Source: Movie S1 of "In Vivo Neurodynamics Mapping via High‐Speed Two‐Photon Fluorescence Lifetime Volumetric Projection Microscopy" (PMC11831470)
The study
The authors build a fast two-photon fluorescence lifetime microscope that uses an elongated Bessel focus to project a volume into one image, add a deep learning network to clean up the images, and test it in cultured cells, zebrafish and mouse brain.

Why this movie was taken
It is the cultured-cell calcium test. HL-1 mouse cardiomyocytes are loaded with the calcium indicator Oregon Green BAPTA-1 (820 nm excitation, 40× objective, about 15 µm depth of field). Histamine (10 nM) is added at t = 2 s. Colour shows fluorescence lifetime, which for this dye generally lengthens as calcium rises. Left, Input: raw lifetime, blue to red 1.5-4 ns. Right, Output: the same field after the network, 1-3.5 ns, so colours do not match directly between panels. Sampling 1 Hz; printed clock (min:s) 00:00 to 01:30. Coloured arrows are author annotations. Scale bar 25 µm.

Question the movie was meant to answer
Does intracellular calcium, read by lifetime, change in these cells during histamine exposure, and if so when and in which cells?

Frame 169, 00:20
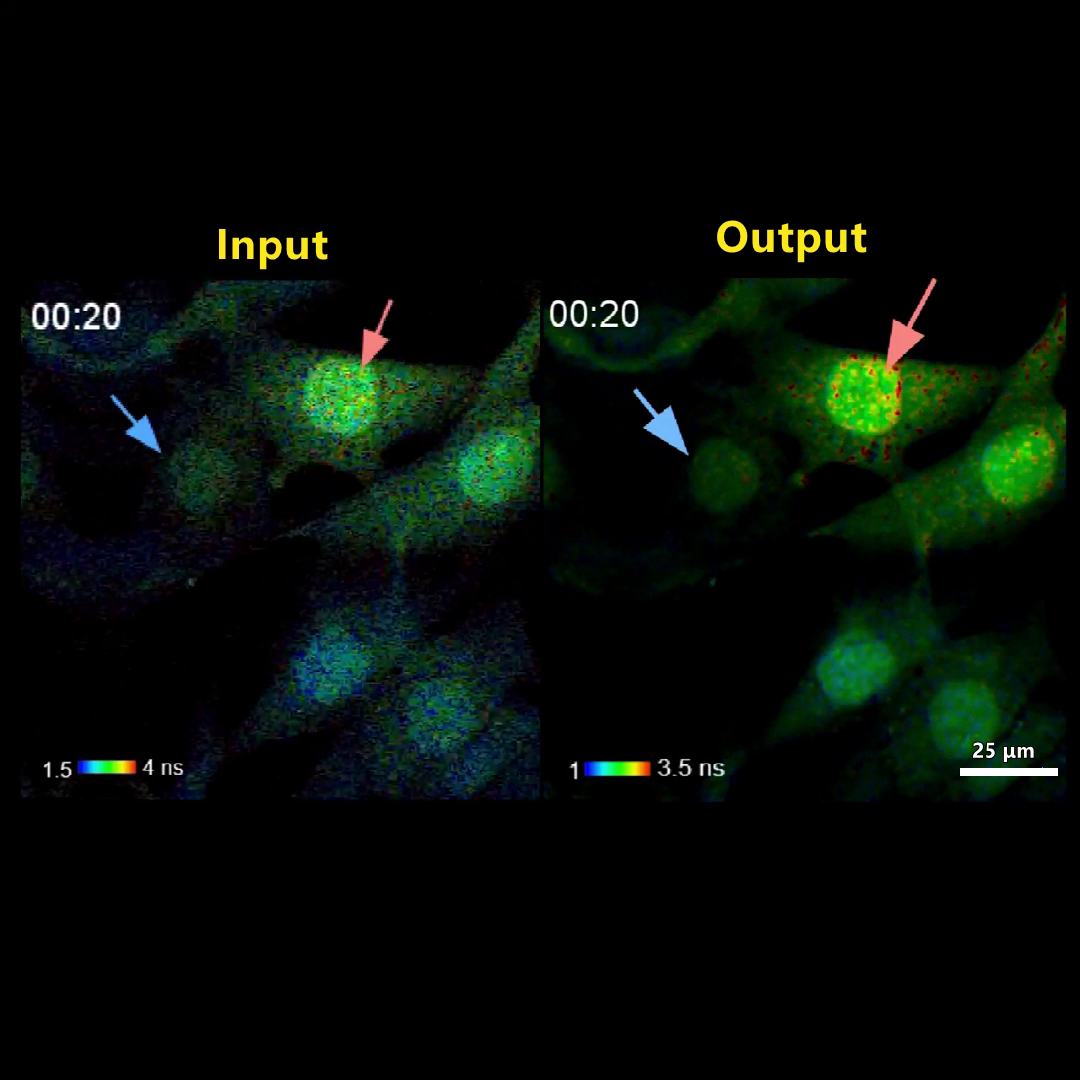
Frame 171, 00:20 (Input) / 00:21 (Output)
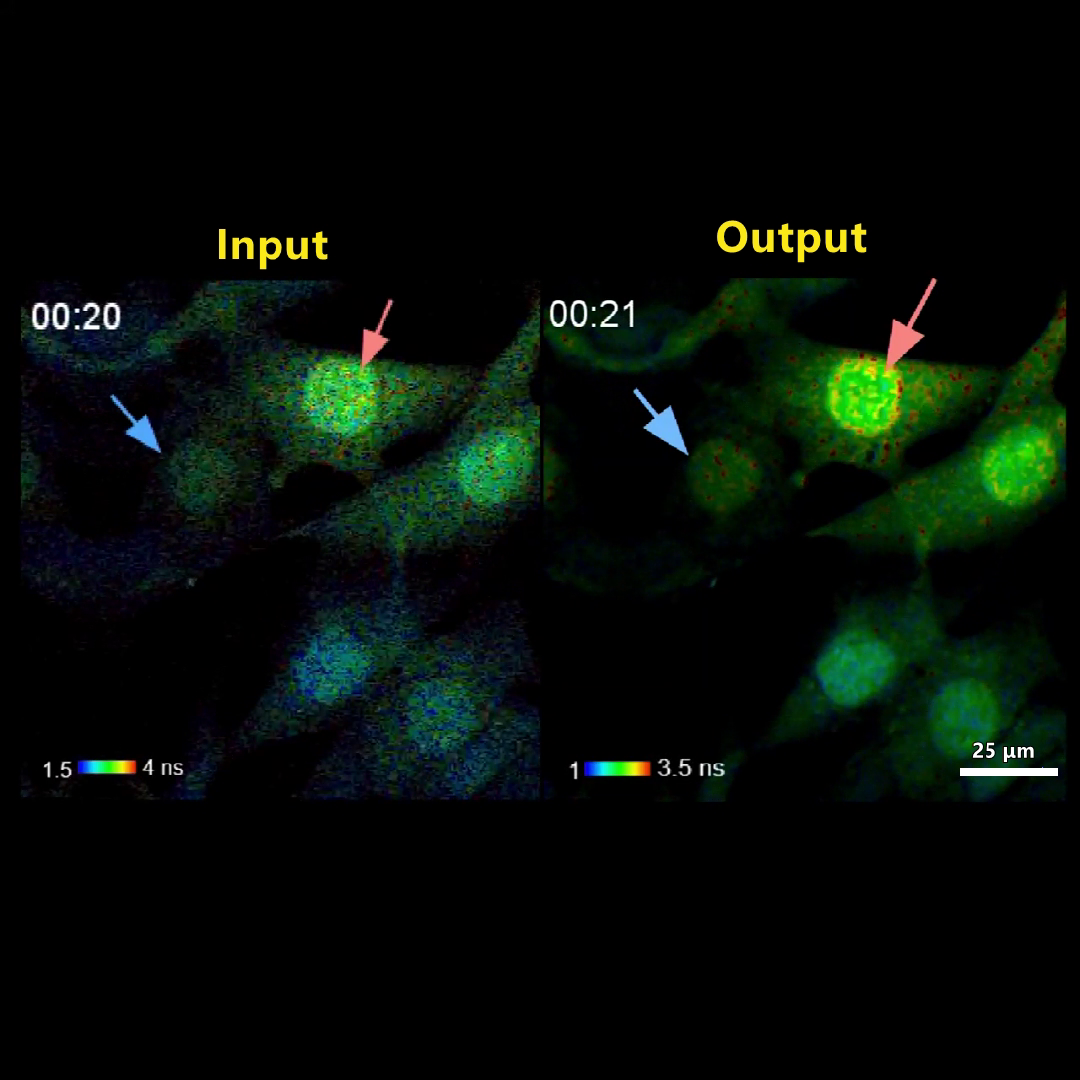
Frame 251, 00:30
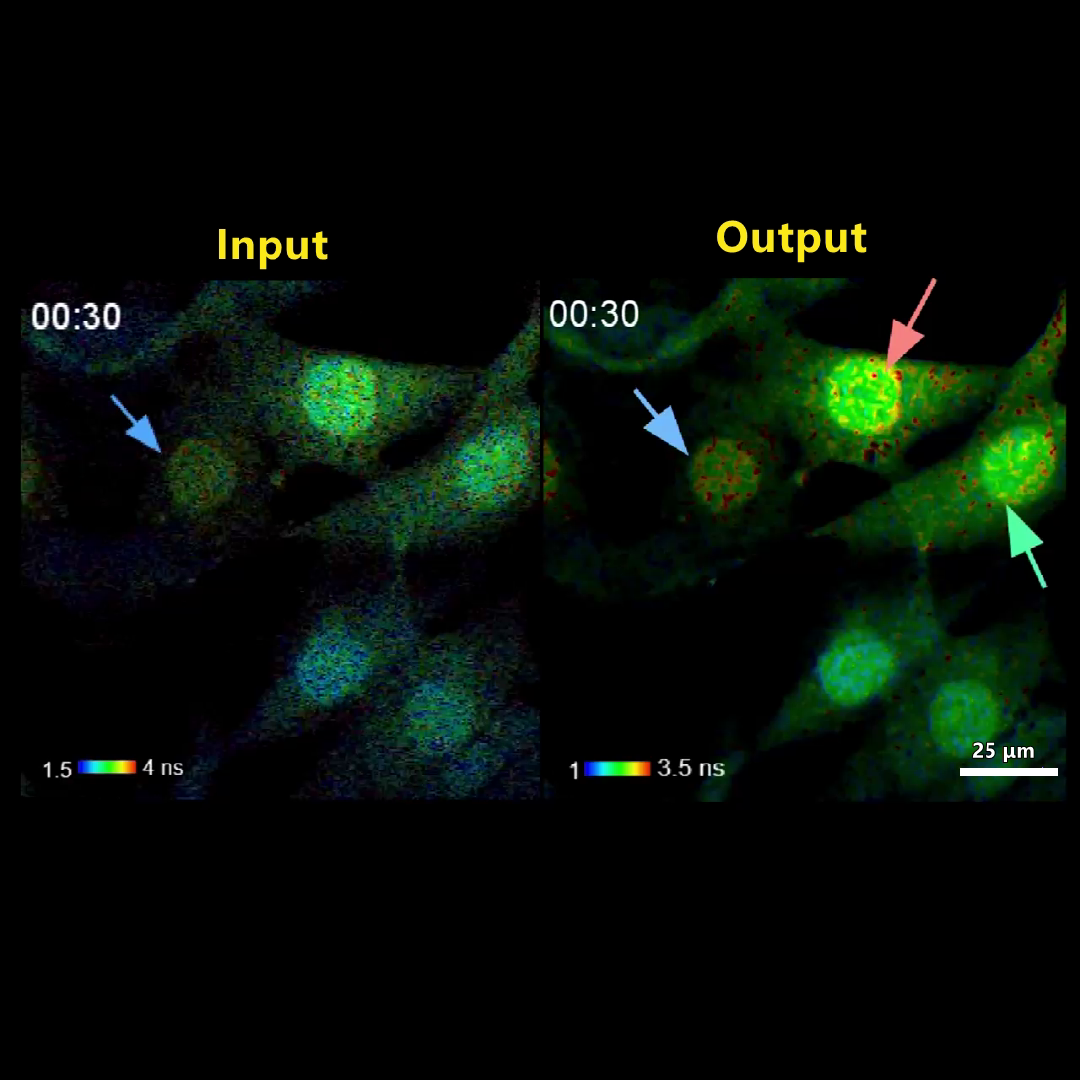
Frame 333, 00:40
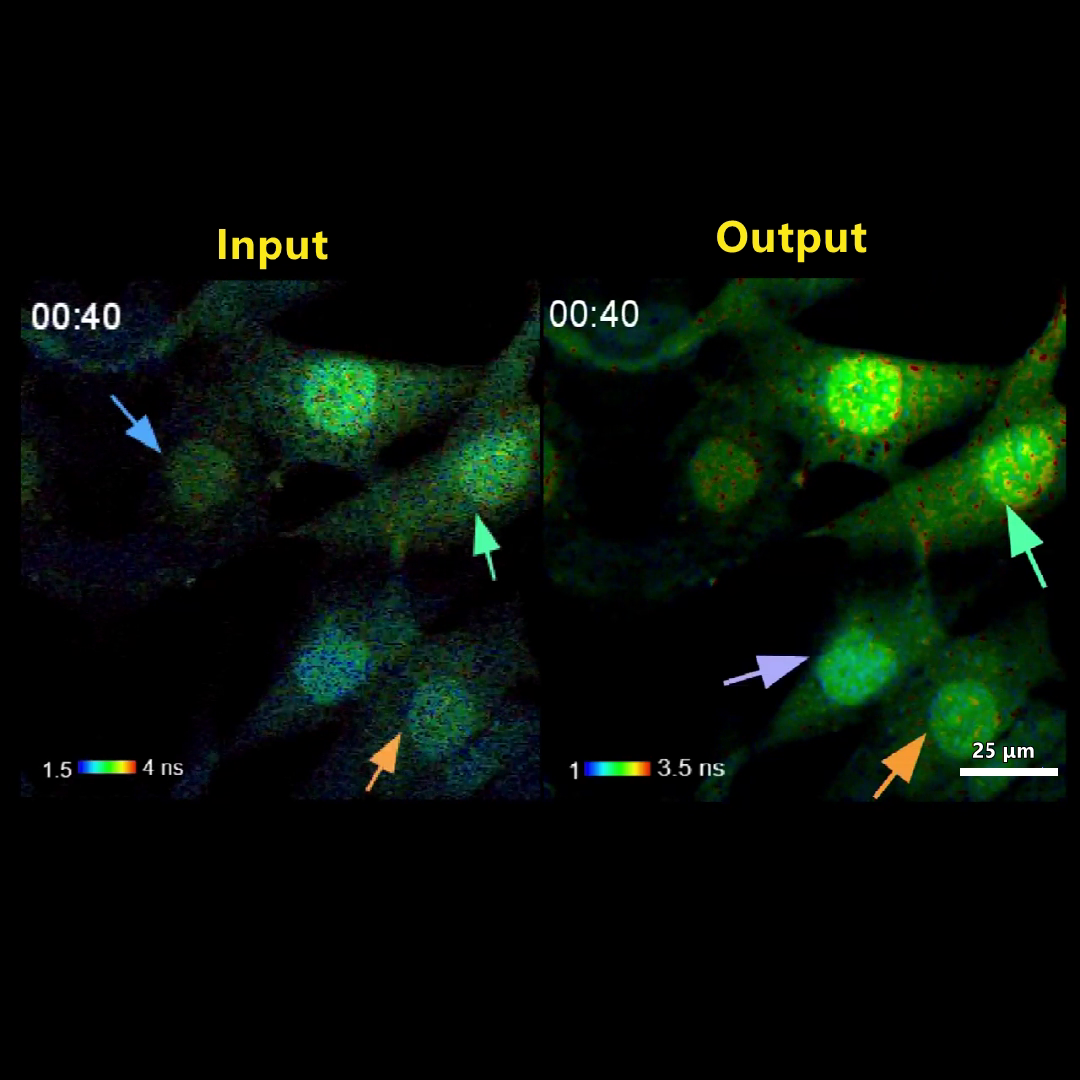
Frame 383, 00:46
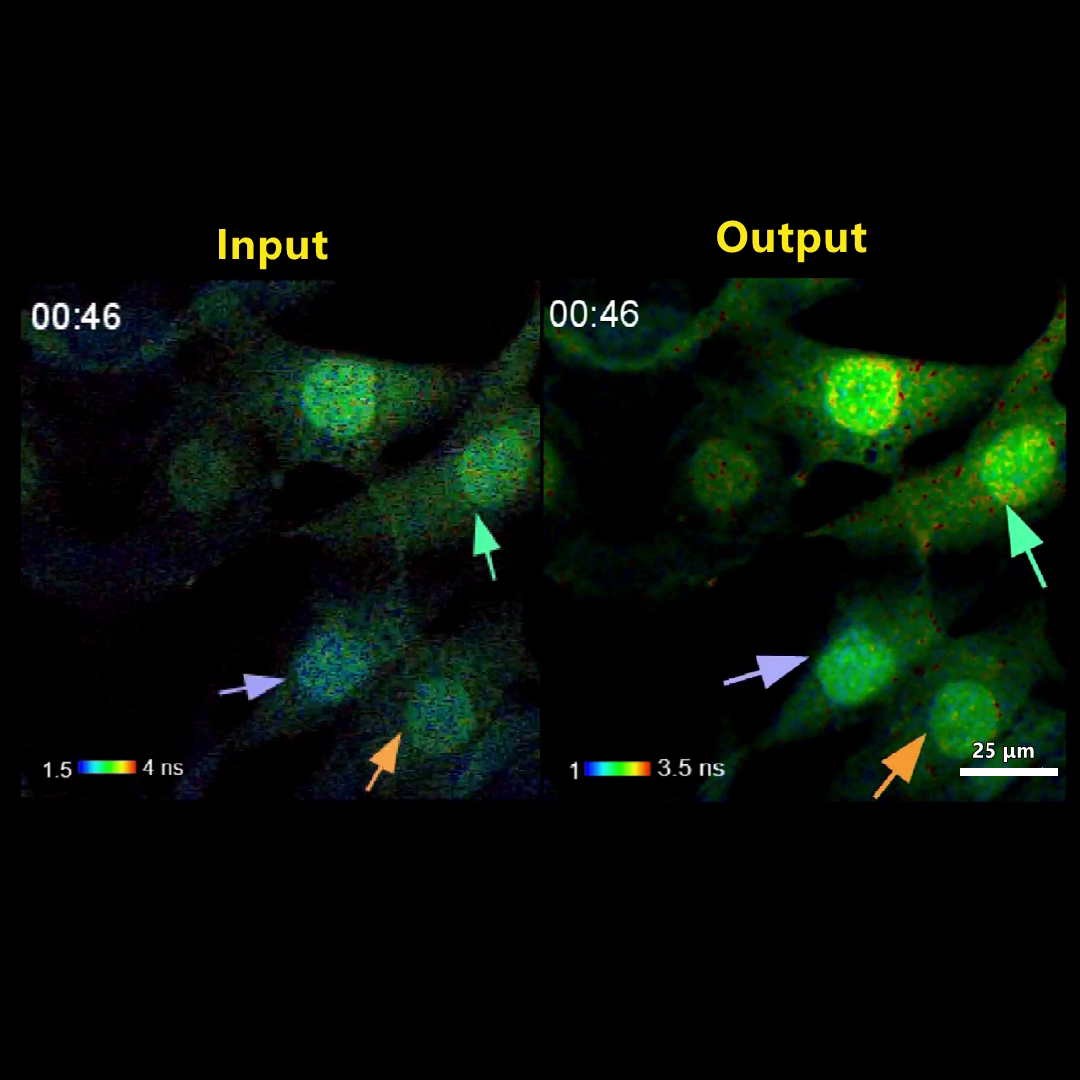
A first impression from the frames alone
Two dim, separated regions rise, peak and recover together while brighter cells nearby do not. Both regions jump within about a second of each other from 18 s, peak around 24-30 s and decline together to about 68 s. The upper cell is already past its peak then and does not share this time course. No connecting rise is visible between the two. Shared timing through both rise and slow recovery suggests one thin cell extending beyond the dye's visible range, or strong coupling through gap junctions. Two independent cells crossing threshold together by chance is less likely but cannot be excluded from one event. Electrical coupling alone would not obviously match the slow decline.

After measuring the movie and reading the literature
Two "linked" cells are one cell, mirrored
The dim patch at the left margin that seems to respond in step with the faint cell is a mirror image of that same cell, probably made as the scanning mirror turned round at the edge of the field, so this movie gives no sign of a second, coupled cell.

Not run, because they need new material: membrane staining, dye transfer, and the scanner position signal. The cause of the artefact is therefore inferred; the duplication itself is measured.

The reader saw a dim margin patch change lifetime in step with the faint left-hand cell and suggested one extended cell or gap-junction coupling. The timing is correct. In the raw panel both regions shift hue from 18 s, are furthest shifted around 24-27 s, and return near 68 s. Their hue traces correlate at 0.97; against the other four cells the patch gives -0.18 to 0.26. The best lag is 0 to 1 s.

The explanation is different. Averaged frames look like an ink-blot: a ring above, a crescent below and a dark hole between, symmetric about one vertical line. Searching all mirror lines picks x about 102 in the raw panel and 625 in the network panel; fine structure matches at 0.49 and 0.43 against medians near zero. Mirrored strips placed elsewhere reach at most 0.25, and rows without the nucleus match at 0.82. Splitting the raw panel into five time blocks and three row bands gives the same line in 15 of 15 tests (0.52-0.89, against 0.36-0.67 for the best line elsewhere), including before the event. A truncated nucleus is predicted where the patch lies, and a small speck has its twin.

The likely cause is that the galvo mirror was still turning when line recording started; Methods list galvo scanners. In 1 of 4 other movies, s004, microglia at the left edge appear in changing mirrored pairs, with the same line in 8 of 8 sampled frames (0.96-0.99). The other three show no visible fold, though s005 has a weak undecided match.

Measurements that fit less well: the patch is about 16° redder in hue than its mirror strip from 25 to 65 s in the raw panel (5° against the rest of the nucleus); the Output panel's shared second-to-second hue changes with that strip are weak (0.20, against up to 0.16 elsewhere); and its fixed-width mirror test is modest (0.37 against 0.27). None supplies an alternative source for mirrored specks and arcs.

The paper plots the left-hand cell as cell 2 and never numbers the patch; Figure 3C appears cropped to leave it out. Figure S9 could not be displayed. The nearest opened paper, PMC11147734, describes forward-scan samples overflowing into the backward scan. Practical message: exclude the left 82 pixels of each panel of Movie S1, and the left edge of s004, from cell counts or synchrony analysis.

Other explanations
1. One thin cell extending beyond visible dye: would share timing but not give a mirrored speck, ring and crescent about one axis. About 0.01.
2. Two coupled cells: same objection. Membrane stain, dye transfer and gap-junction blocker were not done and cannot be run here. About 0.01.
3. Two independent cells by chance: same objection; below 0.01.
4. Scattered light from the nucleus: gap brightness is 1.5-5 against 22-40 in the patch. Below 0.01.
5. Digital reflect-padding: already in the raw panel, inexact and smeared near the axis, so not a plain pixel copy. About 0.08; would still make the patch a copy.
6. Optical ghost: would add a ghost over real tissue rather than a sharp-line mirror. About 0.04; still an artefact.

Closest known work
PMC11831470 (source, opened in passages): same cell 2 response; no mention of the mirrored strip.
PMC11147734 (opened in passages), the nearest: with fixed samples per line, mistiming makes the forward scan overflow into the backward scan. Same principle of forward and backward passes mixing; differs in being small jitter in resonant scanners, not a fixed fold about 21 µm deep.
PMC5626505 (opened in passages): fast MEMS sweeps depart from the command and warp images; different scanner, no mirrored cells in the passages read.
PMC7106961 (search opening only): HL-1 calcium under altered gravity; nothing on this.
What is left as new: no biology. Only the note that this movie and s004 contain a duplicated edge strip, which I did not find stated. Mirrored edges from scan turnaround are established practical knowledge; checks found no paper describing exactly this.

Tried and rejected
Shared brightness flicker as evidence: rejected, unrelated cells also correlate 0.49-0.70. Unmirrored duplication: maximum r 0.22. Scatter: gap stays dark. Fold in the other three movies: s001 and s006 peaks fall on different axes in the two panels; s005 gives 0.51 and 0.66 at 37-38 px, about the 99th percentile of its own null, undecided. In s004 the lifetime panel alone gave only 0.70 at 28 px and did not win there; the claim rests on the intensity panel and on sight. Checks failed for memory and were rerun (22, 23, 38). Figure S9 image not displayable.

